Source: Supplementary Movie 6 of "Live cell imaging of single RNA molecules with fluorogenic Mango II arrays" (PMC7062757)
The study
The authors build an array of Mango II RNA aptamers, which make the dye TO1-Biotin (TO1-B) fluoresce on binding, and test it as a tag for imaging RNA in live and fixed cells, alongside the established MS2 system.

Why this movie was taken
It compares the two labels on one RNA. Live Cos-7 cells express a doxycycline-inducible RNA carrying adjacent 24-repeat Mango II and MS2 stem-loop arrays. Green: TO1-B (200 nM), reporting the Mango array. Red: NLS-tdMCP-mCherry, a coat protein that binds the MS2 loops and carries a nuclear localisation signal, so unbound protein is also directed to the nucleus. Rows: TO1-B, mCherry, merge. The two columns appear to show the same field; the middle right mCherry panel has contrast raised about 4x over the middle left, and the lower right merge appears to use that setting. Widefield, 226 ms per frame, 200 frames; printed clock (min:sec) runs 00:00 to 00:44. Scale bar length not available.

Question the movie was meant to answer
What signal is visible in each channel, inside and outside the nucleus, how does it behave over time, and how do the channels and contrast settings compare?

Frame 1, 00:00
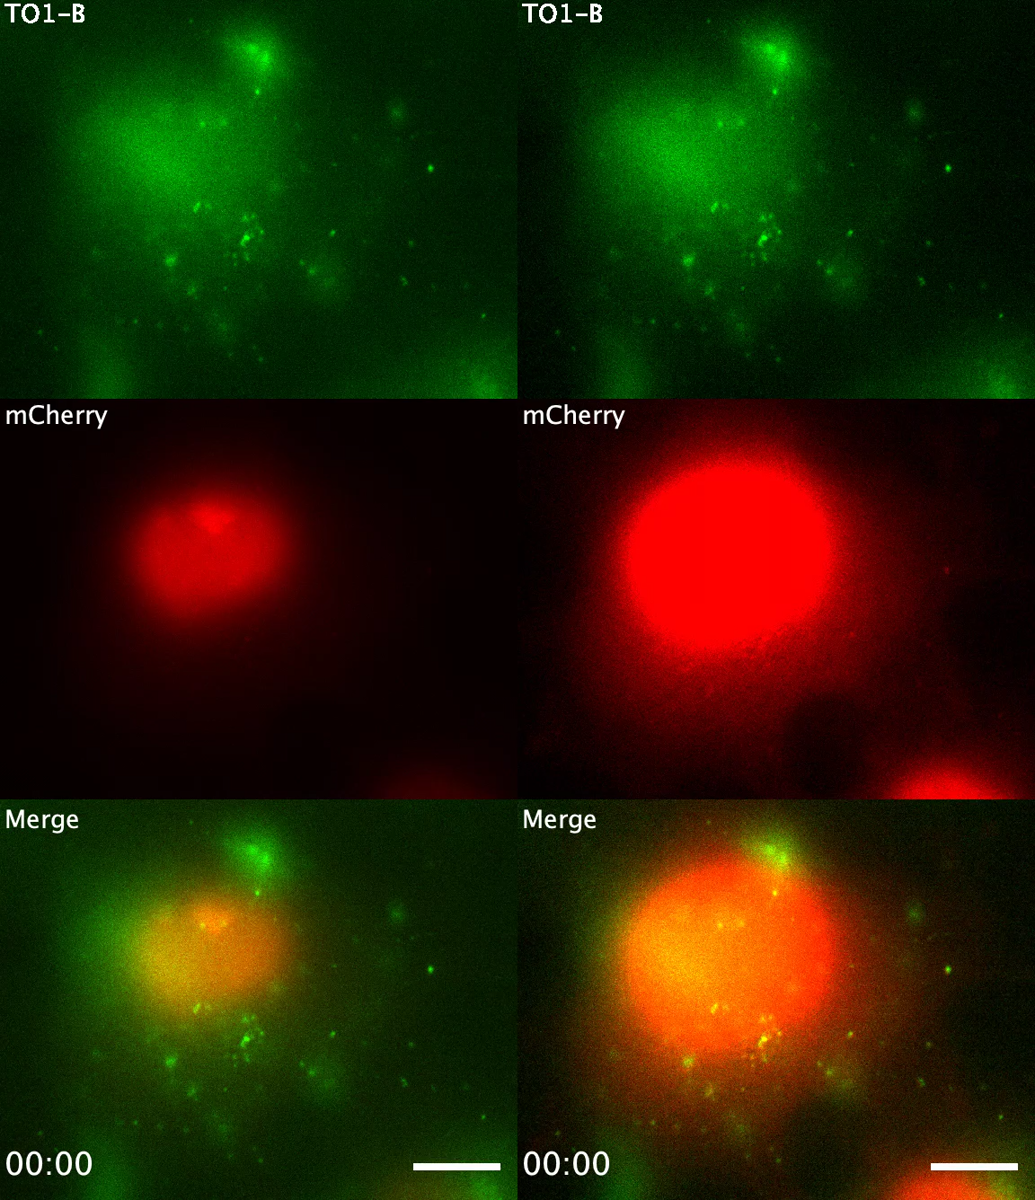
This Cos-7 cell carries an inducible RNA with two tags in tandem. Mango II aptamers switch on TO1-B fluorescence when they bind the dye, while MS2 loops recruit NLS-tdMCP-mCherry. RNA made in the nucleus should bind both labels and then be exported. Coat protein without RNA is drawn back by its NLS, so the nucleus fills with mCherry whether or not RNA is there, whereas free TO1-B should stay dim. The movie asks whether the same RNAs can be followed with both labels on either side of the nuclear envelope.

At the start, mCherry is overwhelmingly nuclear, with a brighter patch near one edge. Small TO1-B foci lie over that patch, so it may hold transcription sites or accumulated RNA, though one frame cannot tell which. Diffuse TO1-B extends past the nucleus, probably unbound or nonspecifically bound dye plus out-of-focus signal. The cytoplasm holds many TO1-B puncta, some clustered beside the nucleus and others isolated, candidates for single RNAs or RNA groups. Raised contrast saturates the nucleus and exaggerates its size, but reveals weak cytoplasmic mCherry and several faint spots. The clearest lies under an isolated bright TO1-B punctum, and weaker ones match other scattered puncta, including one between it and the cluster, so more than one particle probably carries both tags. The large TO1-B patch at the nuclear edge has no clear mCherry counterpart and could be trapped dye; being bright in TO1-B alone, it also argues against bleed-through as the source of the paired spots.

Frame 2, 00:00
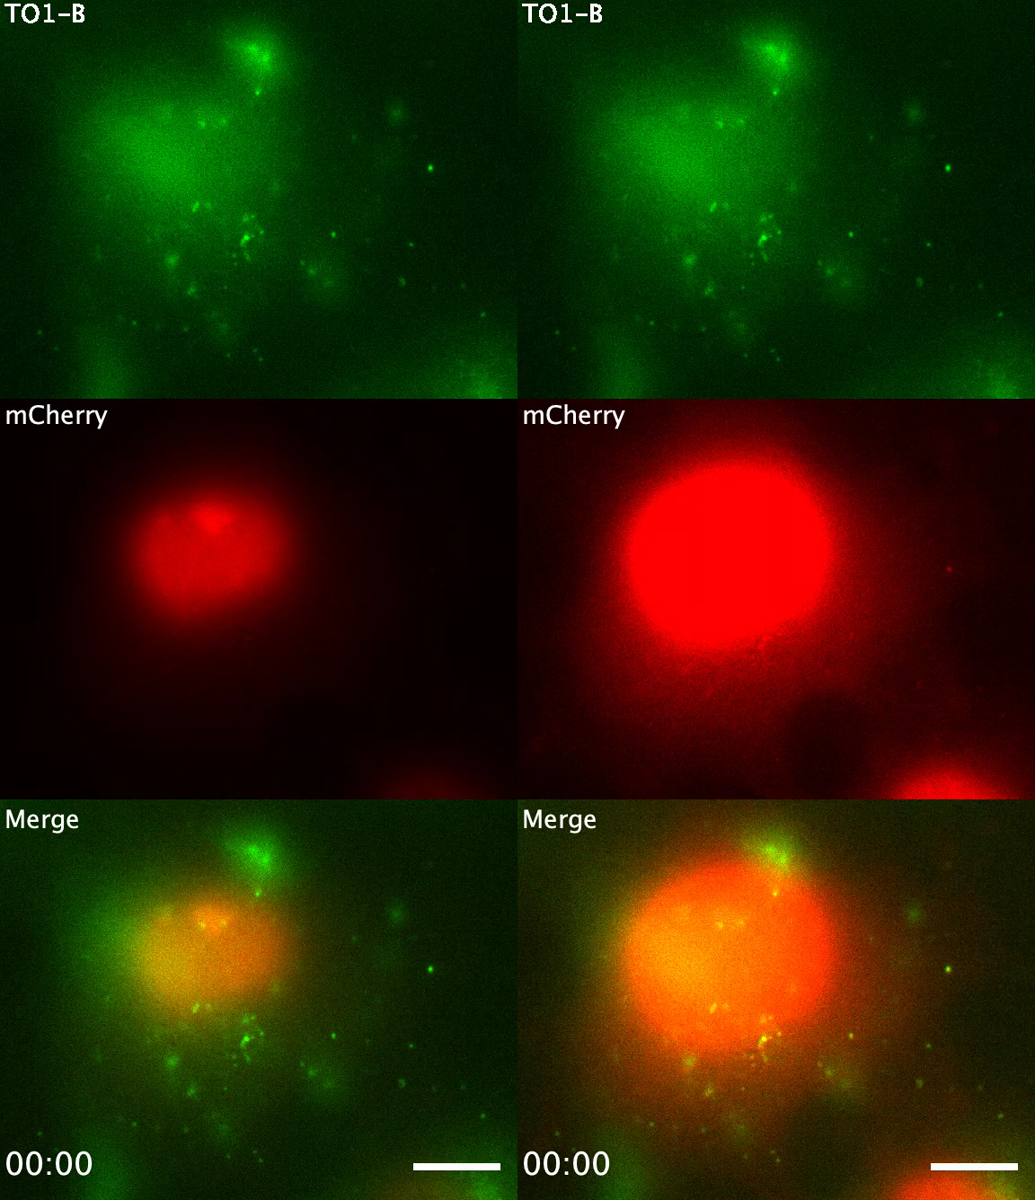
Over this interval of less than a second, the labelled RNA system is essentially unchanged. The perinuclear TO1-B cluster and most of the scattered cytoplasmic puncta keep their positions, so these particles are either held in place or moving too slowly to register. In other cells, free mRNPs often move noticeably within a second, so these may be tethered RNAs, for instance on cytoskeleton, ER or translating polysomes. Dye caught in vesicles could look equally still.

The isolated cytoplasmic spot is again present in both channels, and its faint mCherry is now a little more distinct. That repeat makes noise less likely and supports one particle carrying both tags, though its apparent shift is too small to call transport. The weaker mCherry spot under the punctum between this particle and the cluster also repeats, as do others under scattered puncta, so dual labelling does not look like a peculiarity of one particle. In the nucleus, the bright coat-protein patch and the TO1-B foci over it also stay put, consistent with an anchored site but not proof of transcription.

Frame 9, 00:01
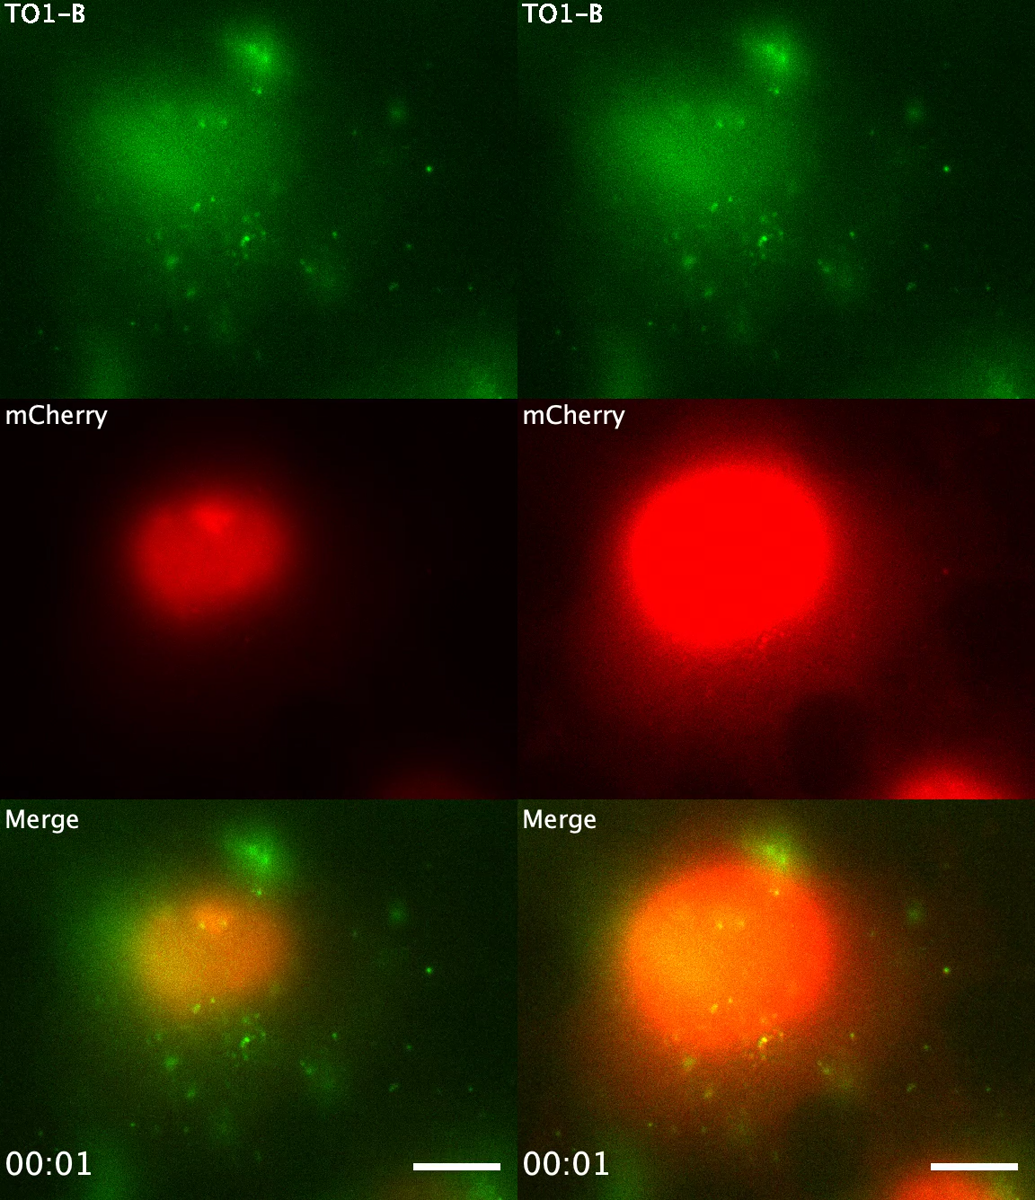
Over this second, the cytoplasmic particles mostly jostle around fixed positions, which fits confined rather than freely diffusing RNA. The cluster beside the nucleus keeps its overall layout, with small rearrangements among its puncta. One spot at the nuclear edge behaves differently: it leaves its neighbour and creeps over the nuclear margin while sharpening, having covered a little under a tenth of the scale bar by the end. Whether it passes above, below or into the nucleus cannot be told in widefield.

The isolated particle keeps both labels throughout, its mCherry spot well above the cytoplasmic background even at the end. The punctum between it and the cluster also keeps its fainter mCherry partner. This strengthens the case for single RNAs or small RNA groups carrying both tags.

TO1-B dims slightly in several puncta and in the diffuse haze, and a few weak peripheral spots are lost. Nuclear mCherry holds steady. Early photobleaching of TO1-B is the likely cause; particles drifting out of focus could account for some lost spots, but RNA decay need not be involved. The nuclear foci stay over the coat-protein patch, so that site remains anchored.

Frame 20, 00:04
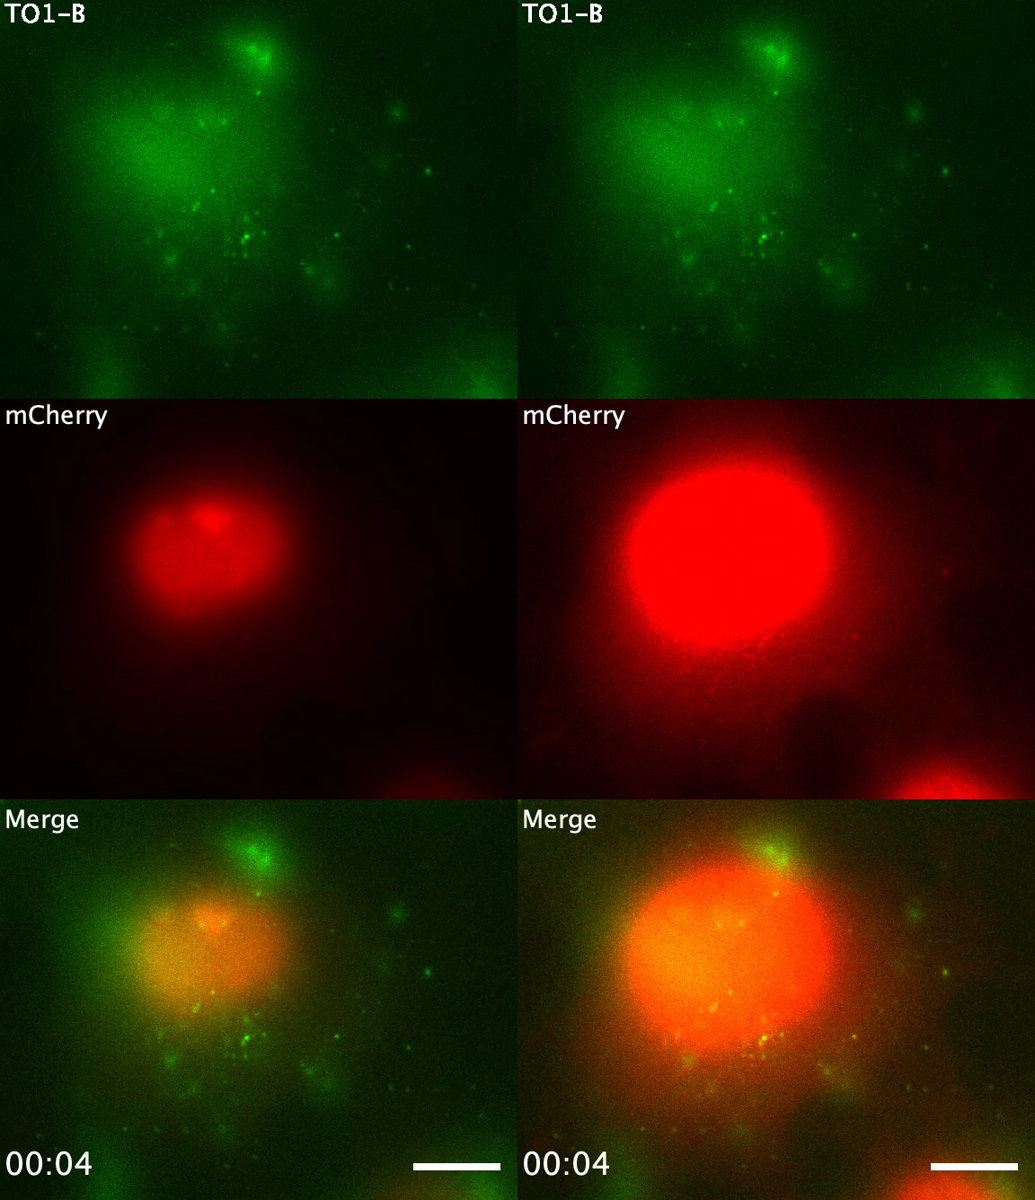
The isolated cytoplasmic particle still carries both labels after about two more seconds, having barely moved. Its TO1-B and its mCherry both dim by roughly a third or more from their opening brightness, which a particle slipping slightly out of focus would produce in both channels at once, with dye bleaching added on top. This steady pairing favours an RNA-containing particle over trapped dye. The TO1-B punctum between this particle and the perinuclear cluster keeps its own mCherry spot, weaker but at the same place throughout, so it is a second particle that probably carries both arrays.

The spot at the nuclear edge continues over the nuclear margin, reaches about a sixth of the scale bar from its start by around 00:04, then holds. That is slow, one-way movement followed by a halt, compatible with slow transport or with riding on a moving structure. The cluster's puncta shuffle locally without dispersing, as expected for RNAs confined by tethering or crowding.

TO1-B keeps fading in the haze, most puncta and the nuclear foci, while nuclear mCherry hardly changes. Selective loss from one label there fits photobleaching of the dye better than RNA leaving or decaying. The nuclear foci weaken in place over an unchanged coat-protein patch, so their dimming need not mean less RNA there.

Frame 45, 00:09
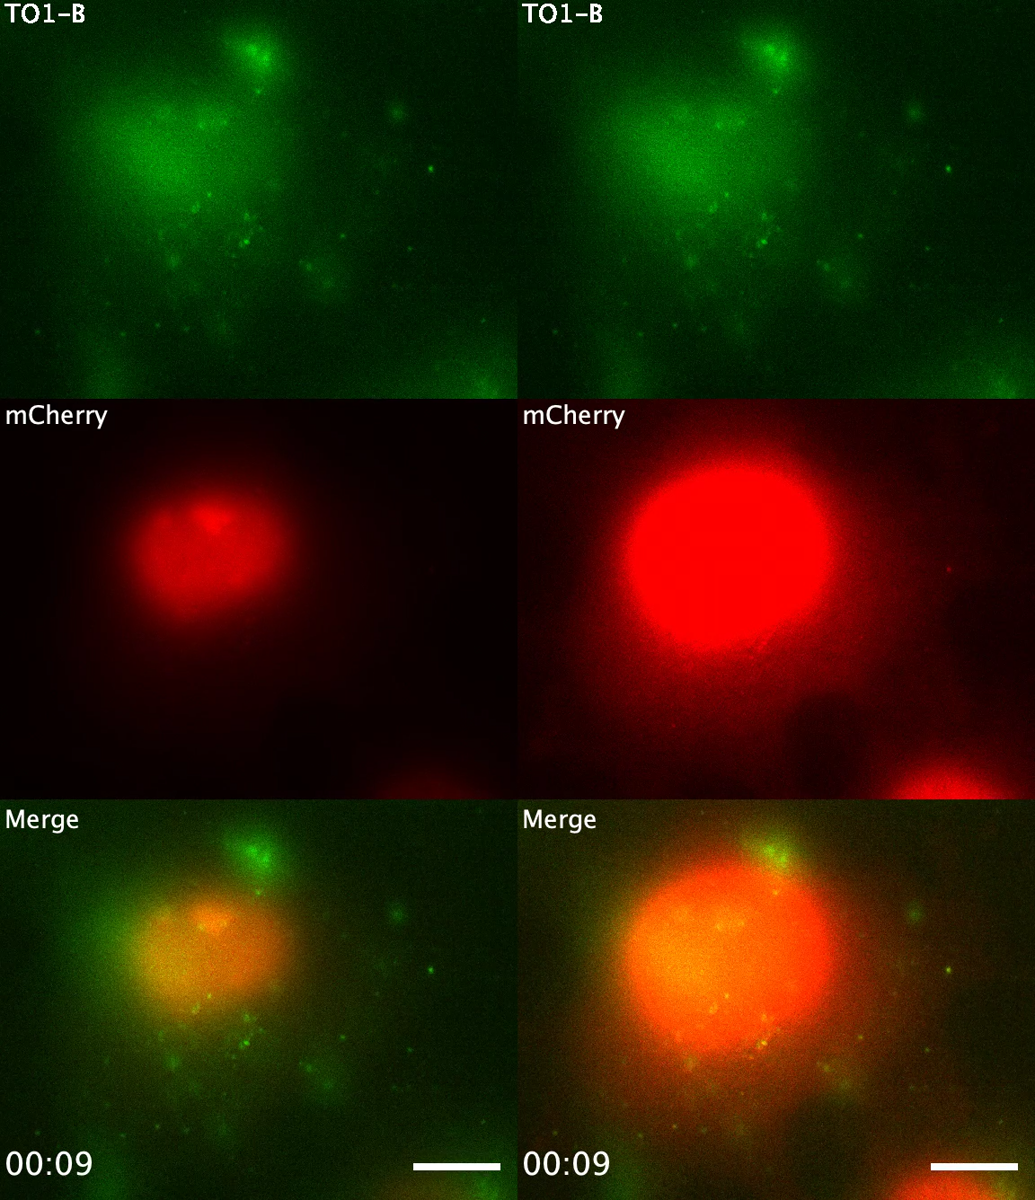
The isolated cytoplasmic particle now moves with both labels attached, the strongest evidence so far that its Mango and MS2 arrays sit on one RNA or RNA group. It creeps slightly toward the nucleus until about 00:07, then within a second shifts away by about a tenth of the scale bar and stays near the new position. Its TO1-B and mCherry spots make the same move and brighten together, which separate objects would not do and which suggests it also rises into focus. The nucleus and the large TO1-B patch do not shift, so stage drift is unlikely. A brief release from a tether or a small cytoplasmic rearrangement could explain it; one short step does not show motor transport.

The punctum between it and the perinuclear cluster also creeps outward by less than a tenth of the scale bar, and its weak mCherry partner creeps with it. The cluster's puncta keep rearranging locally, and the spot that crossed the nuclear margin slips back a little and stays.

TO1-B fades further in the cluster and haze, yet the isolated particle still has a distinct signal, so focus and local motion probably affect brightness alongside bleaching. The nuclear coat-protein patch remains anchored, with weak TO1-B over it.

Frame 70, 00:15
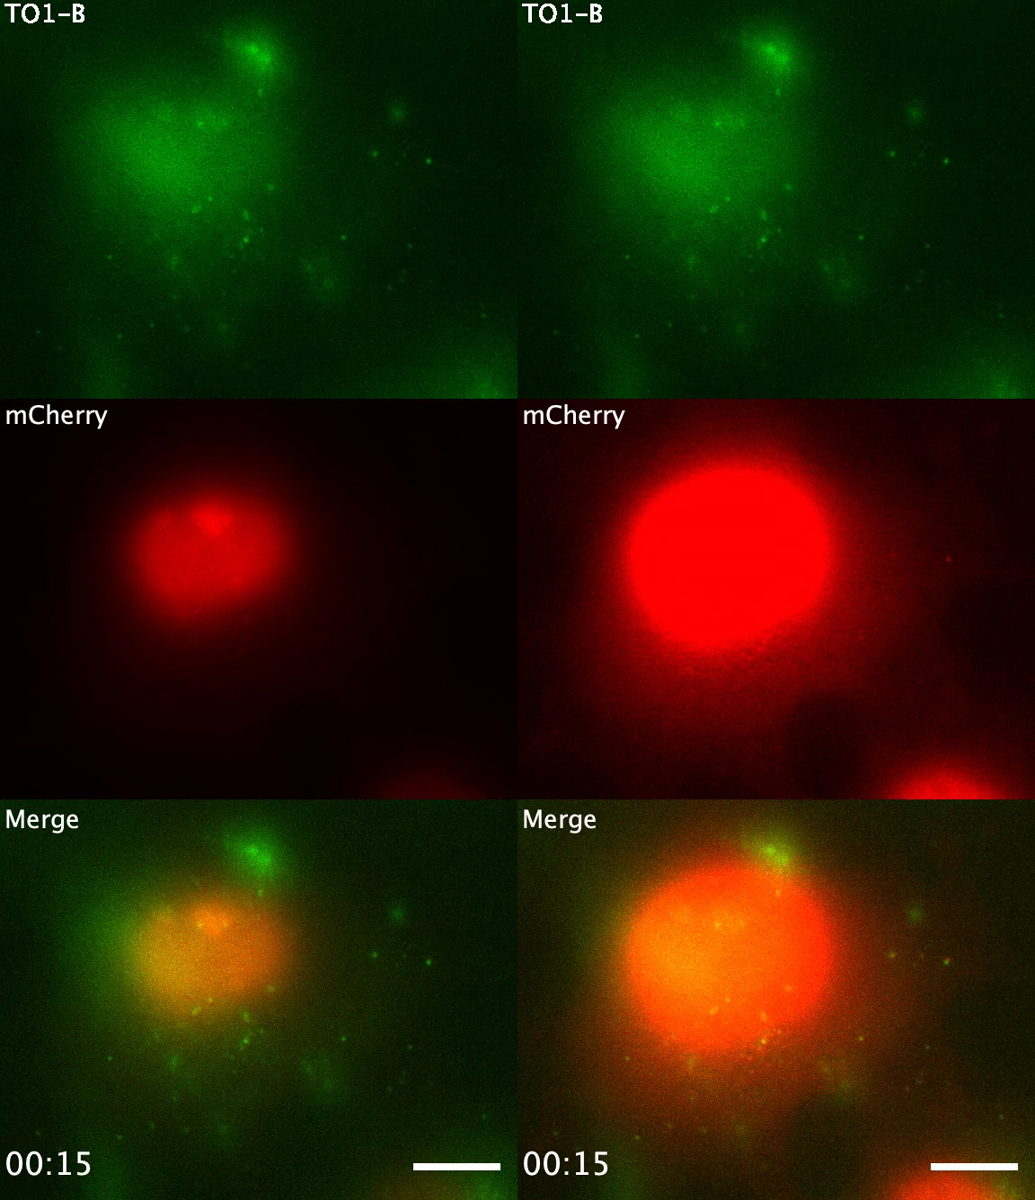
The isolated particle takes another short step with both labels attached, which strengthens the case that it is an RNA, or RNA group, carrying both arrays. After several seconds close to one place, with a slight creep toward the nucleus, it shifts within the last second. TO1-B and mCherry make the same move, roughly sideways to the nucleus rather than along the earlier outward step. A wait broken by brief steps in different directions fits tethering with occasional release, or local cytoplasmic movement, better than a sustained motor run.

Another TO1-B punctum sharpens between this particle and the nucleus by the end, after only a hint of signal there. It probably entered focus, as new synthesis could not deliver a cytoplasmic RNA this fast. A faint mCherry spot brightens with it at the same place, so it too probably carries both tags. The punctum nearer the cluster stays put with its own weak mCherry.

The perinuclear cluster dims with only local rearrangement, while cytoplasmic mCherry hardly changes, so bleaching still falls mainly on the dye. The nuclear site stays anchored.

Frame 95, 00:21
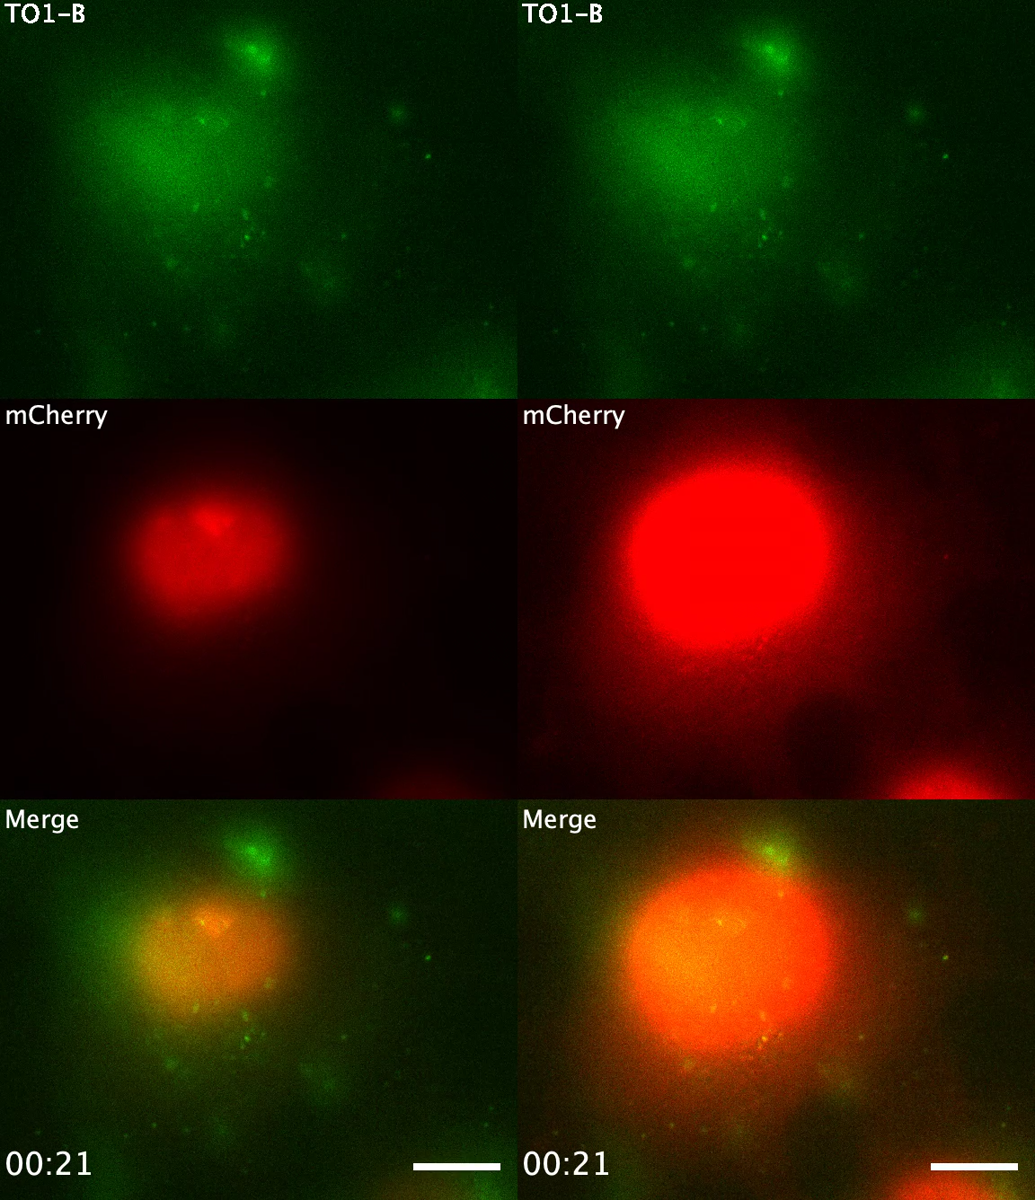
The isolated particle roams and partly returns with both labels attached, as expected for one RNA or RNA group held on a loose tether. It drifts sideways and slightly outward until about 00:17, holds there to about 00:20, then steps back toward the nucleus in the last second. TO1-B and mCherry follow the same path: both are bright during the hold and both dim after the step back, so the dimming is more likely a change of focus than loss of either label. This reversal argues further against sustained motor transport, although local cytoplasmic movement remains possible.

The punctum that sharpened nearer the nucleus fades early and is gone by the end, in both channels. Its brief appearance supports passage through focus.

The perinuclear cluster dims while keeping its layout. Raised contrast shows mCherry grains following several of its puncta, so some probably carry coat protein, although glare from the nucleus hides others. Over the nuclear coat-protein patch one TO1-B focus is clearly brighter for most of this interval than it was around 00:09, while the patch itself hardly changes. A small move into focus could explain that as well as more RNA or fresh dye, and no RNA is seen leaving the site.

